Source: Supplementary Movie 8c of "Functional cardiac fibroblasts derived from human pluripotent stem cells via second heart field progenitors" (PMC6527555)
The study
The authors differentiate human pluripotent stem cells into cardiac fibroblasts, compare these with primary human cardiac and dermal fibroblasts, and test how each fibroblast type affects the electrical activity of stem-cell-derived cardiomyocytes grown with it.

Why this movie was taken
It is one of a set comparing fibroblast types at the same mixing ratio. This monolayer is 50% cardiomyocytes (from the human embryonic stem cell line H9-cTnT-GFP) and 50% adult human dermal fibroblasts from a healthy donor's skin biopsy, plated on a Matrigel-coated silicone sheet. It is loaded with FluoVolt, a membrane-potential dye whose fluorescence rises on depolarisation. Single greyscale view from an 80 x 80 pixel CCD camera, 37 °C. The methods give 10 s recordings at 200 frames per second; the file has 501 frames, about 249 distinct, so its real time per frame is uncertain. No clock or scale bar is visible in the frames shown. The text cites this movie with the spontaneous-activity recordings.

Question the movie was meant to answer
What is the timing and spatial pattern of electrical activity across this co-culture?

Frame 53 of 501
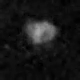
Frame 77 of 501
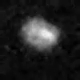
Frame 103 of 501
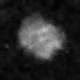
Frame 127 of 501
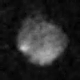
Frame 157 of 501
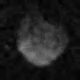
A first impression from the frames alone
The strongest depolarisation signal appears where wavefronts converge or reach a boundary. Seen: a recess that lags at about frame 53, partly enclosed by activated cells, holds the strongest signal by frames 72-77. In beat 2 the gap between two activated arms (frames 315-329) fills, and the strongest signal then lies in or beside it (frames 343-345). Later maxima lie at the lowest lobe (frames 115 and 372-375) and at the border cluster next to a still-dark notch (frames 127 and 401), both at the edge of the active area. Known: where fronts collide or reach a sealed end, downstream load falls, so upstroke and overshoot can increase; a diverging front is more heavily loaded. Inference: one source-sink rule could explain all three bright sites, whereas the notes treat them mainly as dye-rich pockets or bunched cells. It would make peak signal a map of local load, possibly including fibroblast load. Contraction and unequal dye loading remain live alternatives.

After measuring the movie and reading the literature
Bright heart-cell patches mostly reflect fixed local differences
In one sheet of human heart muscle cells mixed with skin fibroblasts, much the same patches glow brightest on both beats, and only one of nine brightness peaks was both late relative to its neighbours and fast-rising, so brightness cannot be read as a map of where electrical waves meet.

Only 1 of 9 brightness maxima, the recess in beat 1, is both strongly convergent and fast-rising for its size. The decisive tests, pacing from another side, motion block and raw fluorescence, cannot be run on this movie, so the cause is untested throughout.

The bright sites are real and unsaturated. The recess in beat 1 has the highest absolute upstroke rate on the patch and a late main rise. Two facts weaken the picture of a late pocket filled by colliding fronts. The earliest visible activity of each beat lies only 2-4 pixels away, and the recess already carries signal then. Its lateness also depends on how timing is defined: 7 of 10 definitions in beat 1, 4 of 10 in beat 2. In beat 2 its normalised rise is slow.

The general rule fails. Peak is unrelated to convergence across the patch in 2 of 2 beats. The upper-centre maximum has a slow rise in both beats. Rims are dimmer than interiors in 10 of 12 sectors, and late tissue is dimmer; blur or thin edges may contribute. None of 3 testable movies, 15 beats in all, shows a significant positive link, and 10% dermal fibroblasts show the reverse. No replicate 50% dermal fibroblast movie exists in the set.

One supportive-looking correlation between beats (0.63) is largely circular, since peak-only changes yield 0.82. Weaker positive values of 0.27-0.37 survive under three other timings, so a small effect remains possible.

The best account is fixed differences in cell number or dye, plus waveform shape. Peak maps share 85% of variance, and fixed maps dominate in 3 of 3 other movies. The bright excess fades during decay, and beat-to-beat peak changes bring little area change (slope 0.18-0.22; gain control 0.99). I infer that local synchrony sharpens the signal. Against this, area slopes elsewhere are 0.46-0.77, and noise may supply about a quarter of the main-movie variation. Overshoot and contraction stay open.

The source paper plots uneven chevrons in Fig. 10b without comment and otherwise treats rate, velocity and arrhythmia. Collision-raised upstroke is published (PMC6062105), as are the limits of raw optical amplitude (PMC6798176). The time base of 5 ms per frame is inferred: about 270 frames per beat gives 0.7 Hz, the reported rate. What is left is one site on one beat: a minor, mostly ordinary result.

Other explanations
A. One source-sink or sealed-end rule for all bright sites: about 7%. For: border cluster convergent in 2 of 2 beats. Against: 1 of 9 maxima meets both criteria; no patch-wide link; dim rims; 0 of 3 movies.
B. Reduced load at the recess in beat 1 only: about 12%, overlapping with synchrony. For: late main rise and highest absolute upstroke. Against: early foot beside the origin, slow normalised rise in beat 2, area not raised with peak.
C. Origin-adjacent waveform: the recess sits 2-4 px from the earliest signal and has an early foot then a late main rise. Blur or a stacked pacemaker region could yield this; about 20% for the recess alone. Against: the start site itself peaks at only 120-135.
D. Fixed dye or cell-density gain alone: about 18%. For: r2 0.85. Against: ratios fade in decay; beat-to-beat shape changes.
E. Contraction or motion as the main cause: about 10%, not excluded. Blebbistatin is listed for plating medium; the text read does not list it in the imaging solution. The off-patch spot is steady within 1-2 px, which tests camera drift only.
F. Saturation: excluded.
Rivals overlap, so the figures do not sum to 100%.

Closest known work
Nearest, PMC6062105 (opened, passages): Ex293 monolayers with micro-obstacles plus a model; colliding fronts raise local speed, safety factor and upstroke velocity. Same proposed physics; differs in cell type, controlled geometry, and upstroke measured in the model rather than raw dye peak. Left as new here: only one site in one beat in a cardiomyocyte-dermal fibroblast sheet, cause untested.
PMC6798176 (opened, passages): optical upstroke is set chiefly by local conduction through spatial averaging, and amplitude is normalised because of dye and illumination differences. Whole hearts; supports the ordinary reading.
PMC3792354 (opened, passages): APD longest at pacing sites, shorter at late and collision sites; resembles our duration v activation rho -0.63. Rat and pig tissue.
PMC3817246 (not opened, abstract): simulated source-sink dispersion and wavefront curvature.
PMC4188572 (not opened, abstract): structure modulates electrotonic loading.

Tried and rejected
1. Change in peak v change in convergence, rho 0.63, surrogate p below 0.001: rejected as evidence, because T50 was set at half of each pixel's own peak; a synthetic peak-only change gave 0.82. Fixed thresholds: 0.05 (20%), 0.17 (30%), 0.19 (grey 45), all p above 0.1. Still positive: 0.37 at 50% of mean peak (p below 0.01), 0.30 at 70% (p 0.03), 0.27 with maximum dF/dt (p 0.036). As the 50%-of-mean threshold biases downward in the synthetic (-0.66), a weak true link is not excluded and counts against my reading.
2. Positive control: 5% peak gain per SD of convergence change gave 0.67.
3. Peak v width between beats (-0.72): rejected, noise alone gives -0.61.
4. Noise null of sd 0.01: too small, since rest fluctuation is 2.9% of median peak.
5. Recess as a simple late pocket: weakened by the early foot beside the origin.
6. Saturation: excluded.

